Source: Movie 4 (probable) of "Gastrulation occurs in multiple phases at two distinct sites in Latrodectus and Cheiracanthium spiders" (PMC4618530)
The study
The authors film living embryos of three spider species, follow single cells by hand, label deep cells with a dye and cut sections, to learn where and when cells leave the surface in gastrulation.

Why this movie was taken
It follows individual cells at the rim of the germ disc (the disc of cells resting on the yolk) in late gastrulation. Probably a brown widow embryo, Latrodectus geometricus, seen from outside in mineral oil; no treatment is described for it. There is no fluorescent reporter: yellow-orange and blue are false colours painted by hand on two groups of traced cells. Single panel, no printed clock or scale bar; frames 3–5 min apart, about 20 h in all. Eggs are 0.7–1.0 mm across.

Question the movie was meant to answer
What do individual cells at the rim of the germ disc do over this period?

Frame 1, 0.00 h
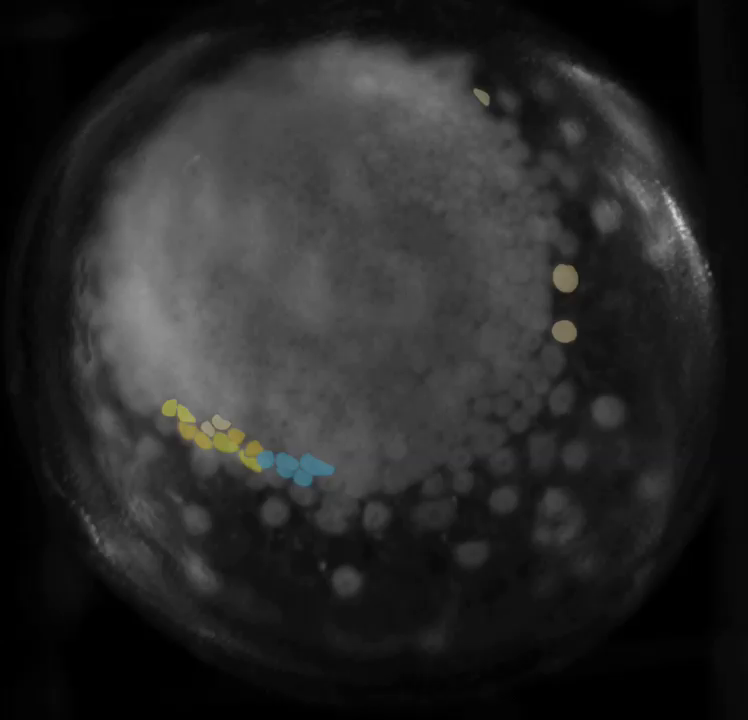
The spider embryo is in gastrulation, its cells gathered into a germ disc on a large yolk mass. Here the disc is a dense, pale sheet covering much of the visible egg surface, its small cells so crowded that their outlines blur in the interior. Larger pale, rounded bodies lie scattered over the darker yolk outside. These belong to the sparse extra-embryonic population and may be only the nuclear region and surrounding cytoplasm of broad cells: in Parasteatoda, extra-embryonic cells are large, yolk-rich and very thin at their margins (PMC4982120). Contrast comes from light scattered by cells against yolk.

In Parasteatoda, cells leave the surface both at the central blastopore, giving central endoderm and cumulus, and at or near the rim, giving peripheral endoderm and mesoderm (PMC9535882). The rim becomes the anterior, head-forming side. Whether a given rim cell dives inward, divides, or stays in the surface ectoderm can only be settled by following it, hence the hand tracing.

At this moment the traced cells are still on the surface. One group forms a band one to two cells deep along the rim, with a few members standing isolated at or just beyond the edge elsewhere; the second continues that band as a short neighbouring cluster. The border is compact beside the traced row but looser on the opposite flank, where cells grade into separated ones. No internalization can be judged yet from a single frame.

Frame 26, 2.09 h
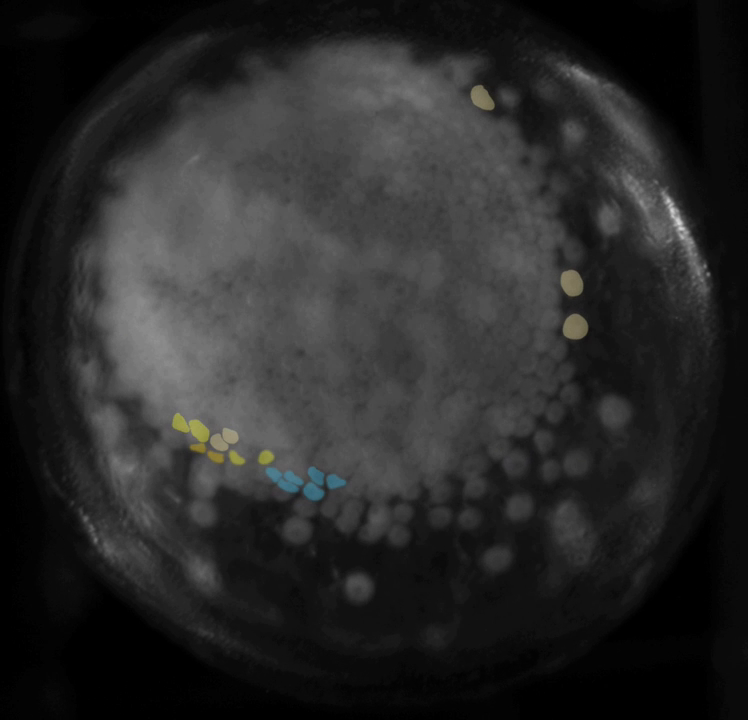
Two rim cells have left the surface, the first sign of internalization here. Both sat on the disc-facing side of the first traced group, next to the second cluster. Their exposed faces shrank over the first hour to small points, which lingered and then closed one after the other by about 2 h. Their neighbours stayed visible, so a focus change is unlikely. Gradual shrinkage suggests ingression by apical constriction, probably driven by actomyosin, though neighbours sliding over them would look similar from outside.

The group's different shades probably mark different fates, a refinement of my two-group description: the lost cells share a shade with two outer-row cells whose exposed faces are now narrowing too. Other members, including the isolated rim cells, remain on the surface.

The second cluster stays superficial and now shows about six smaller outlines, one large cell having apparently divided. Internalization is thus selective, cell by cell, with no fold of the whole rim visible.

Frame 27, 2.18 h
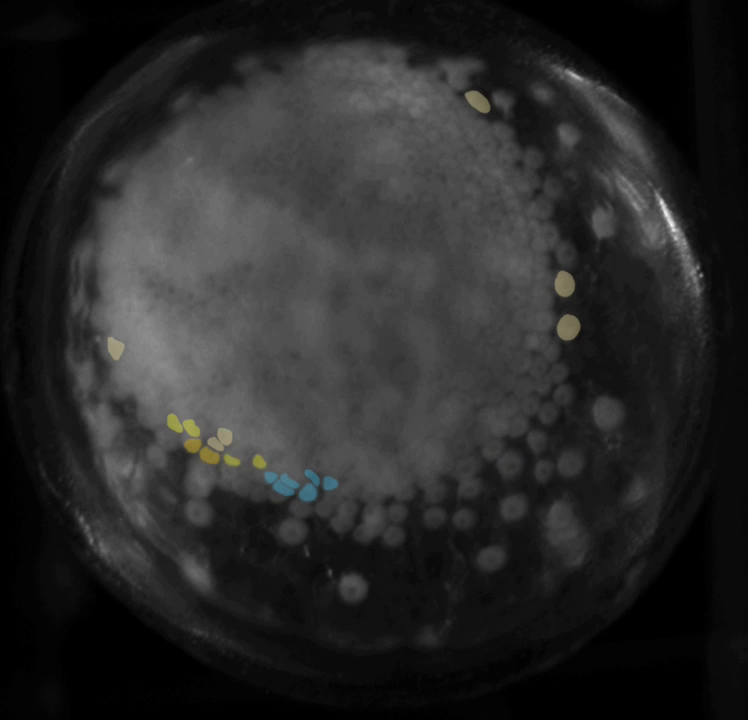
No further traced cell leaves the surface in these five minutes. The traced rim cells keep their neighbours and shift together with the scattered yolk cells, so the whole egg has drifted and no cell has migrated. Ingression here is a process of tens of minutes, too slow for one such interval to resolve, and the second cluster still shows about six superficial cells.

The two outer-row cells that share a shade with the ingressed pair now expose wider faces again. My earlier reading that they were narrowing toward internalization was therefore premature: the change may have been blur, hand-outlining variation or a reversible contraction pulse. One inner-row cell looks smaller, but that difference is within the same uncertainty.

A further isolated rim cell is now marked on the flank beyond the traced row. It probably became traceable as focus sharpened, and need not have emerged from below. Single cells along the opposite rim remain rounded and superficial, so they show no sign of ingression yet.

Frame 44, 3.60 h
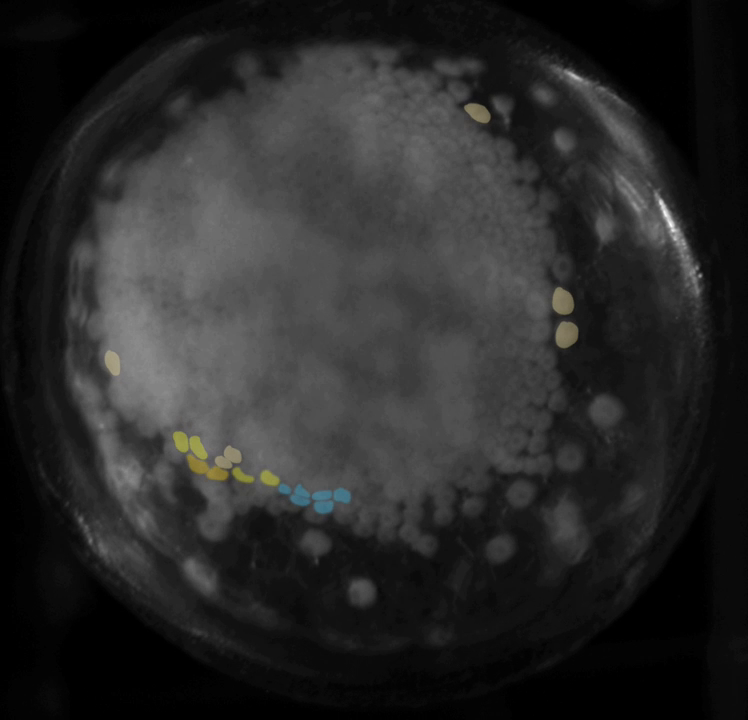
Internalization pauses among the traced cells while the rim tightens. All eight cells of the traced row and the six of the second cluster still expose faces at the surface after another 1.4 h. Ingression of the first pair has therefore not set off a wave through their neighbours. The two outer-row cells sharing the lost pair's shade stay superficial too, so that shade may not predict fate.

The row keeps its length and cell order, without stretching or closing ranks. The second cluster shifts gradually into stacked pairs; its cell nearest the row exposes less surface than before, but the change fluctuates too much to call ingression.

On the looser flank, scattered cells and the disc edge draw together, and two isolated traced cells steadily approach each other. Nearby yolk-surface cells move toward the disc while its rim moves toward them, so whole-egg drift cannot explain all of this. Active migration toward the disc, disc spreading and surface tension between cells are all possible causes.

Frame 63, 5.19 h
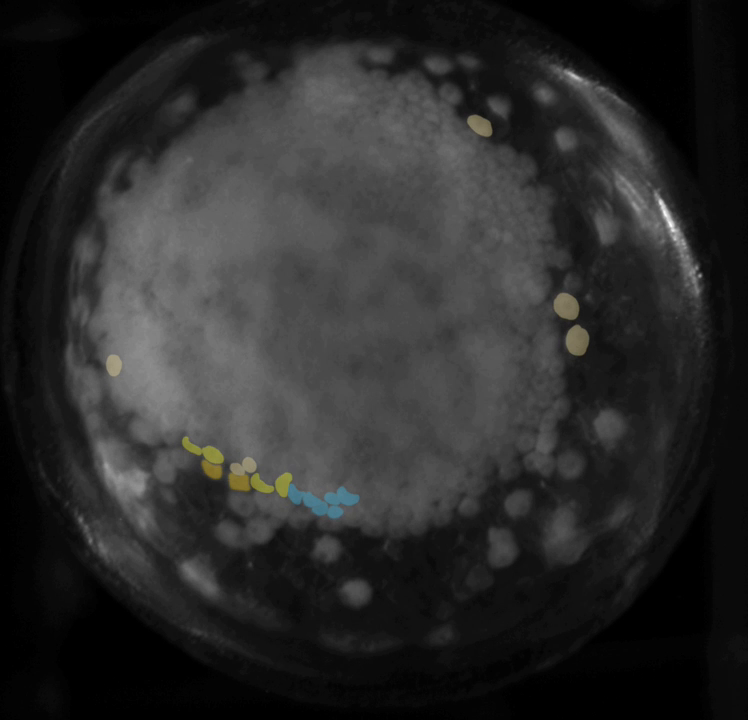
Internalization stays paused among the traced cells, while the rim around them slides and compacts. All eight cells of the row and about six of the second cluster remain at the surface after 1.6 h. The cluster cell next to the row, small at 3.60 h, has regained a broad face, so its shrinkage was reversible. The two paler inner-row cells expose less surface in the last 15 minutes, which could be early apical constriction but is too brief to call. The end cell's thin crescent also appeared at 3.85 h and recovered.

The row shifts about a cell width along the rim toward the second cluster, keeping its order, while several yolk-surface cells hardly move. The tissue is therefore probably carried as a sheet. On the opposite side the disc edge and its isolated traced cell draw inward, and elsewhere rounded rim cells pack into a smoother border, perhaps through increased adhesion or cortical tension. The isolated pair's approach, which I called steady, has stopped and slightly reversed.

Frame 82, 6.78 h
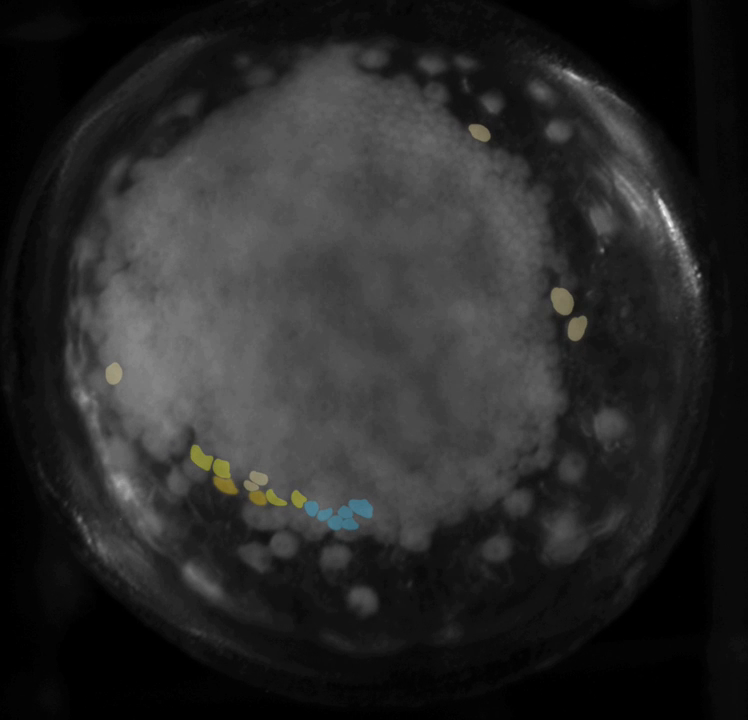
The traced cells remain on the surface while the germ disc carries them along, so their pause in internalization now exceeds four hours. All eight row cells and six neighbouring cluster cells are still exposed, and their order is kept. The crescent-shaped end cell has broadened. The paler inner pair enlarged and then shrank again, weakening my suggestion that they had begun constricting. One outer cell exposes somewhat less surface at the end, still too briefly to call ingression.

The row advances steadily by about another cell width while the rim across the disc draws inward. Nearby yolk-surface cells also move, so egg rotation probably contributes, but others barely shift, leaving room for real sheet movement. Beside the row's free end, a notch appears early and persists as it deepens. Rim tissue may be parting under tension or buckling inward there; no traced cell enters it, so it is not evidence of internalization.

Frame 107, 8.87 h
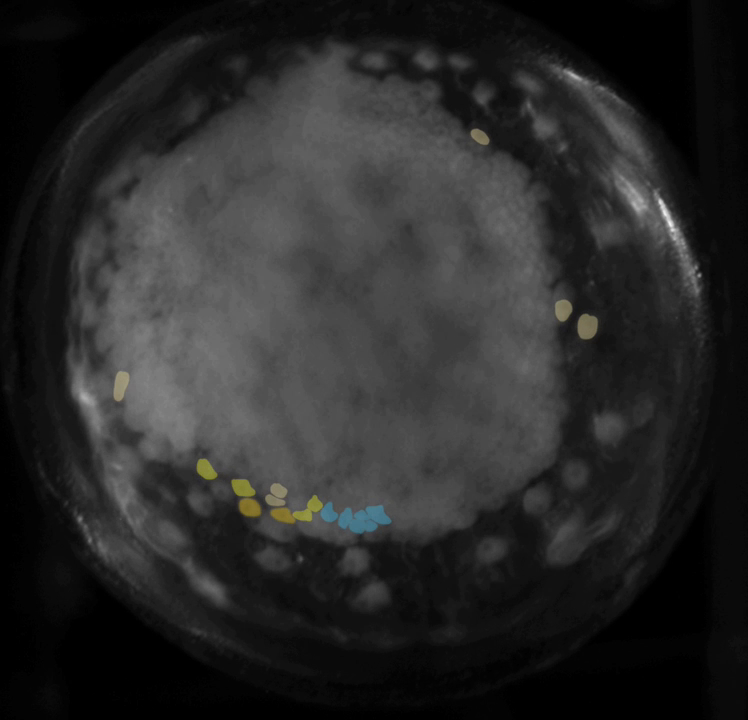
The rim around the traced cells is now rearranging while internalization stays paused, almost seven hours after the first pair sank. All eight row cells and six cluster cells remain exposed, but the row no longer moves as a unit. From about 7.9 h the end cell lags and steadily separates from its neighbour, leaving unmarked rim tissue between them, while the two cells nearest the cluster draw together. Uniform drift cannot change these spacings, so the rim is probably stretching at one end and compacting at the other, through local tension or cell intercalation.

Pale yolk-surface cells beside the row appear to pack against the disc, as if adhering to it, and its border smooths. The notch near the end cell becomes shallower, so its deepening was not lasting.

Of the isolated pair, the disc-side cell shrinks its face by about 8.2 h and stays small, a possible start of ingression. Another isolated cell, on the flank beyond the row's free end, lengthens along the rim.

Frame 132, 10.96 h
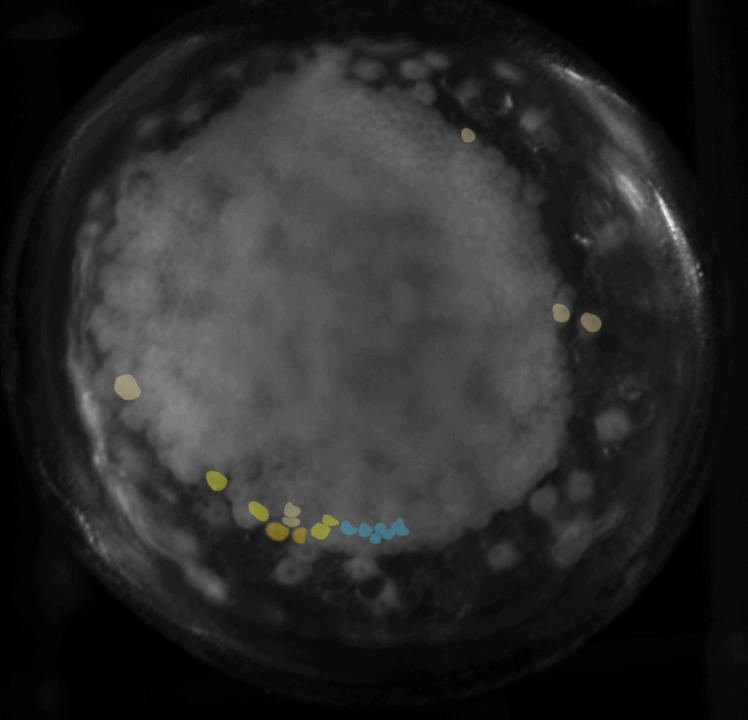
The traced rim cells stay at the surface, roughly nine hours after the first pair sank, while the rim continues to redistribute around them. The end cell separates further from its neighbour, and an unmarked rounded cell now sits beside the gap. Meanwhile the two outer-row cells end closer together, so stretching and compaction persist side by side. Some rotation of the egg contributes, since cells at opposite poles of the disc shift in opposite directions along the rim. Yet the traced row also closes on nearby yolk-surface cells, so the disc edge probably advances over the yolk there.

All six cluster cells remain, but their exposed faces become smaller and more separate after about 10.3 h. This could be early collective apical constriction, crowding or changed outlining, and earlier reversals urge caution.

The isolated flank cell that lengthened rounds up by about 9.5 h and then broadens, so that was a transient shape change. The pair's disc-side cell shrinks further, but so does its partner: both end exposing about 30% less than at 8.9 h. A change shared by both cells could come from rounding up or outlining as well as constriction, which weakens my suggestion that the disc-side cell had singly begun to ingress.

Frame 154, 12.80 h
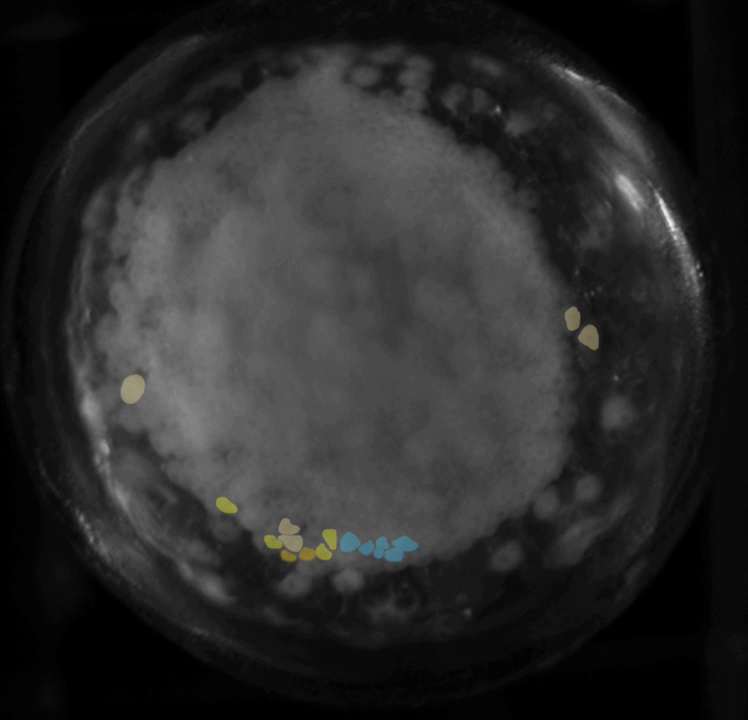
Internalization resumes after nearly eleven hours, now on another part of the rim. The single traced cell farther along the disc edge, past the isolated pair, narrows to a sliver by 11.3 h and dwindles to a speck by about 12.3 h; the speck lingers for some 25 minutes and is gone at 12.8 h. The disc edge beside it stays visible, so ingression by apical constriction is likely, though neighbours closing over it would look similar. Cells evidently sink singly from separate rim sites.

In the row, the two outer cells sharing the lost first pair's shade shrink fairly steadily from about 11.6 h into flattened faces, while the paler inner pair broadens behind them. They may be starting to ingress or being squeezed: the row shortens along the rim, even as the gap to its lagging end cell persists. All eight remain exposed.

The six cluster cells regain broader faces, so my suggestion of collective constriction now looks wrong. The isolated pair's disc-side cell also enlarges, and the two end nearly touching.

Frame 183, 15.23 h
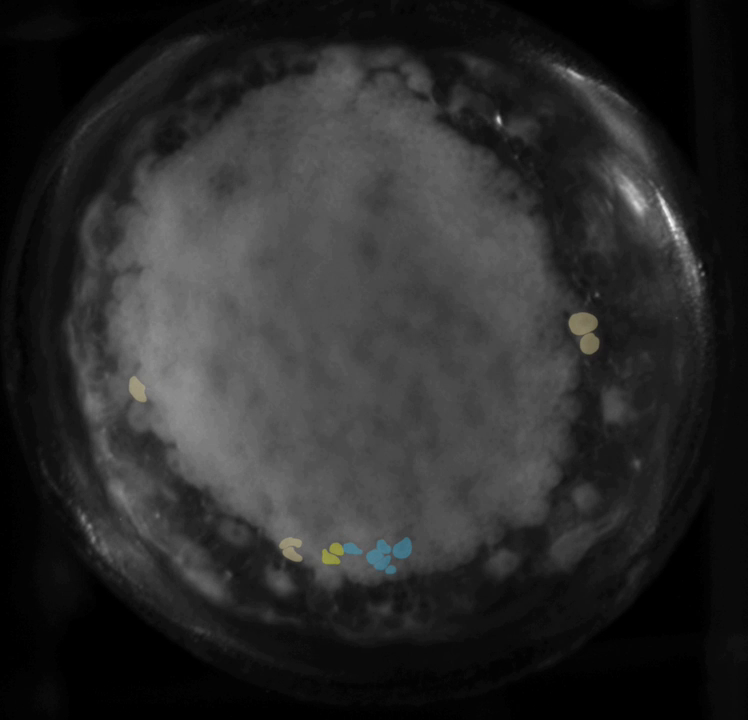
Internalization now speeds up: four of the eight row cells leave the surface within about an hour. One outer cell is gone by 13.8 h, the neighbour of the lagging end cell by 14.0 h, the end cell by 14.4 h and the second outer cell by about 14.6 h. The end cell thins to a sliver along the disc edge first, and the last outer cell dwindles to a small wedge, as expected of ingression by apical constriction, though overriding neighbours remain possible. The outer cells' earlier flattening therefore did precede their loss. Two of the four lost cells share the first pair's shade and two do not, so shade still does not single out the cells that sink.

The row breaks in two, with unmarked tissue between the survivors, so the rim closes over without leaving a hole. The paler inner pair ends as crescents, and the flank cell shrinks fairly steadily after 14.1 h; both may be starting to ingress. The six cluster cells stay superficial, and the isolated pair broadens and touches. Probably these cells feed the mesoderm and endoderm, as internalizing rim cells do in Parasteatoda (PMC9535882), but nothing here shows their fate.

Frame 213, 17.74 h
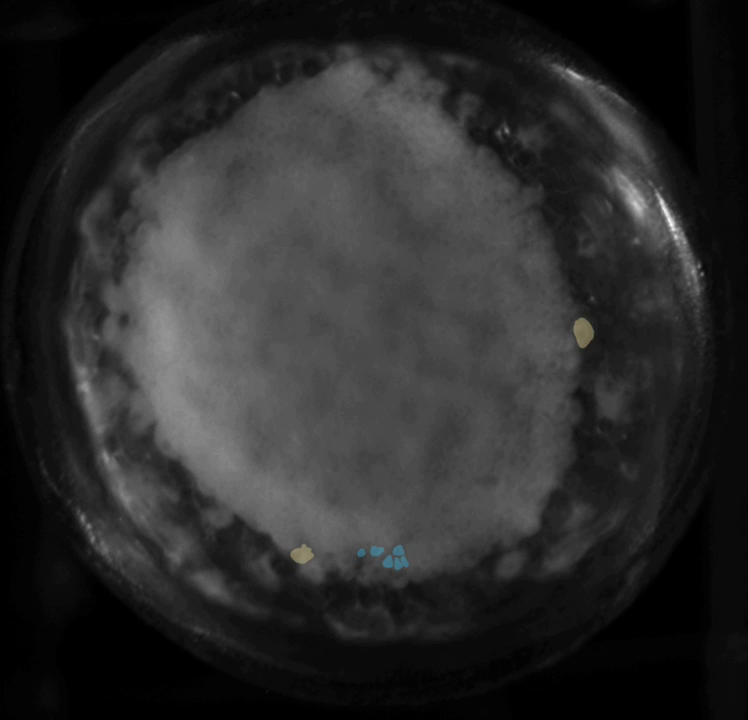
Internalization continues cell by cell along the rim: four more traced cells leave the surface. The two row cells beside the cluster shrink in turn, one gone by about 16.2 h and the other by 16.9 h. One of the isolated pair narrows to a sliver alongside its broad partner and is lost by about 17.2 h. The flank cell dwindles to a speck that lingers until about 17.4 h and then closes, confirming its suspected ingression. Gradual shrinkage at separate sites again suggests apical constriction, and neighbours leave no lasting hole.

The row's paler pair first broadens again, so its crescents were not a steady start. By 17.7 h one cell dominates and its partner is at most a small remnant. Cells of the pale shade are now lost too, so shade probably marks site or grouping within the traced set.

All six cluster cells remain, but their faces have stayed smaller since about 16 h. They may be constricting collectively, though crowding is possible and earlier shrinkage reversed.

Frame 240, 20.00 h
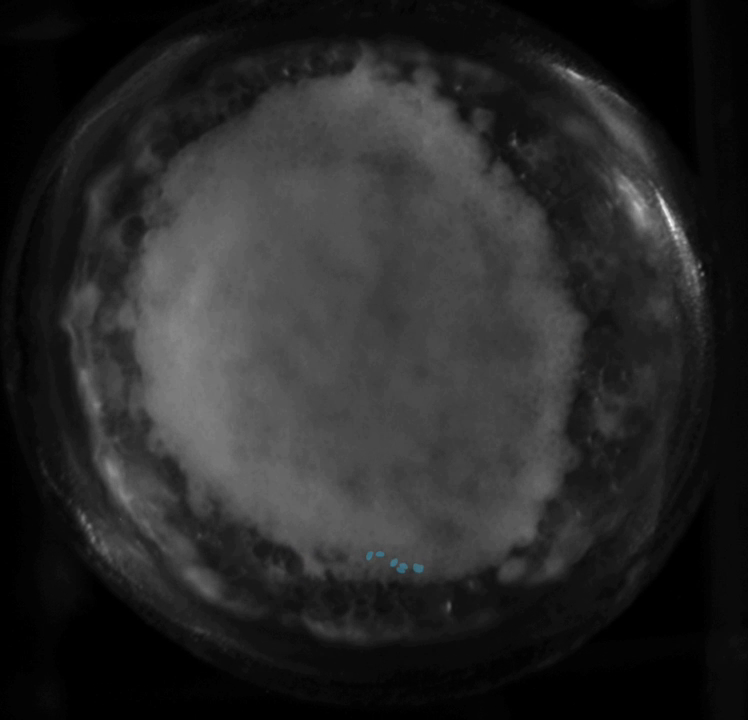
Internalization of the first traced group is now complete: its last members leave the surface at distant sites on the rim. The small remnant of the paler pair's inner cell closes first, by about 17.9 h. Its partner, the row's survivor, stays broad until about 18.5 h, collapses to a sliver by 18.8 h, lingers as a speck and closes by about 19.5 h. The remaining cell of the isolated pair shrinks more gradually from about 18.1 h, through a wedge and a sliver, and is gone by 20.0 h. The disc edge persists at both sites, so apical constriction with neighbours closing over remains the likeliest explanation, though the force cannot be seen. From about 19.2 h, however, dark hollows open in the rim tissue between the row's last site and the cluster, where the sheet may be thinning or buckling over the yolk.

The second cluster stays superficial, with six cells exposed. Its stacked pairs loosen into a staggered line along the rim, probably by exchanging neighbours or being stretched. Their faces broadened by 19.25 h before shrinking again, so my suggestion of sustained collective constriction looks wrong. Neighbouring rim cells thus behaved differently over 20 h: one group sank cell by cell, while the other remained outside. Their later fates are not shown.

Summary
A spider germ disc supplies its deep layers by moving surface cells inward, in Parasteatoda partly from the rim (PMC9535882). Here rim cells left the surface one at a time while the disc edge stayed continuous, without visible infolding of the whole rim; only in the last hour did dark hollows open in rim tissue beside former ingression sites. The cells' exposed faces shrank to slivers or specks and vanished, so apical constriction is probable, although neighbours sliding over them would look similar.

Two cells of the traced row sank by about 2 h. For nearly eleven hours no other traced cell was lost, while the rim slid, stretched in places and compacted in others, partly blurred by egg rotation. A cell at a separate rim site dwindled from 11.3 h and was gone by 12.8 h, then four row cells were lost between about 13.8 and 14.6 h. Four more traced cells went between 16.2 and 17.4 h, and the last three between 17.9 and 20.0 h. The adjacent second cluster, six cells after an early division, stayed superficial and loosened into a staggered line.

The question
Rim cells follow two courses. All fourteen members of the first traced group leave the surface singly, from the row and from isolated sites around the rim; the adjoining second cluster stays outside to the end. The answer is clear for surface behaviour and partial for mechanism and fate. The 0.00 and 3.60 h frames bracket the first two losses, 8.87 and 12.80 h show the intact row of eight and loss of one isolated cell, and 20.00 h shows only the second cluster. The captions of the paper's rim movies define the first group as cells that ingress and the second as cells known to persist, so the groups were chosen by outcome. Their proportions therefore do not represent the rim, and the contrast shows how each kind of cell behaves without predicting which cell will sink. No frame shows cells beneath the surface.

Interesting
1. Internalization came early, paused for nearly eleven hours, then quickened. This could mean two ingression phases or a late trigger. I am confident for these cells and unsure for the rim, since so few were followed. Tracking every rim nucleus with a live marker in several embryos would test it.

2. Faces shrank and recovered repeatedly before some cells finally sank, and second-cluster cells recovered without sinking. Reversible contractility that becomes ratcheted in committed cells could explain this. I am moderately unsure, because hand outlining and focus also vary. Membrane and myosin imaging, with local myosin inhibition, would test it.

3. The large round bodies scattered over the yolk at 0.00 h are mostly no longer distinguishable by 20.00 h; a dim meshwork covers parts of the yolk instead. If they are the nuclear regions of broad, thin, yolk-rich extra-embryonic cells, as in Parasteatoda (PMC4982120), those cells may have spread and flattened further; some could also join the disc or sink. I am fairly sure of the decline, except where rotation or focus hides cells, and unsure of the cause. Dye-labelling single cells, then sectioning, would show where they go.

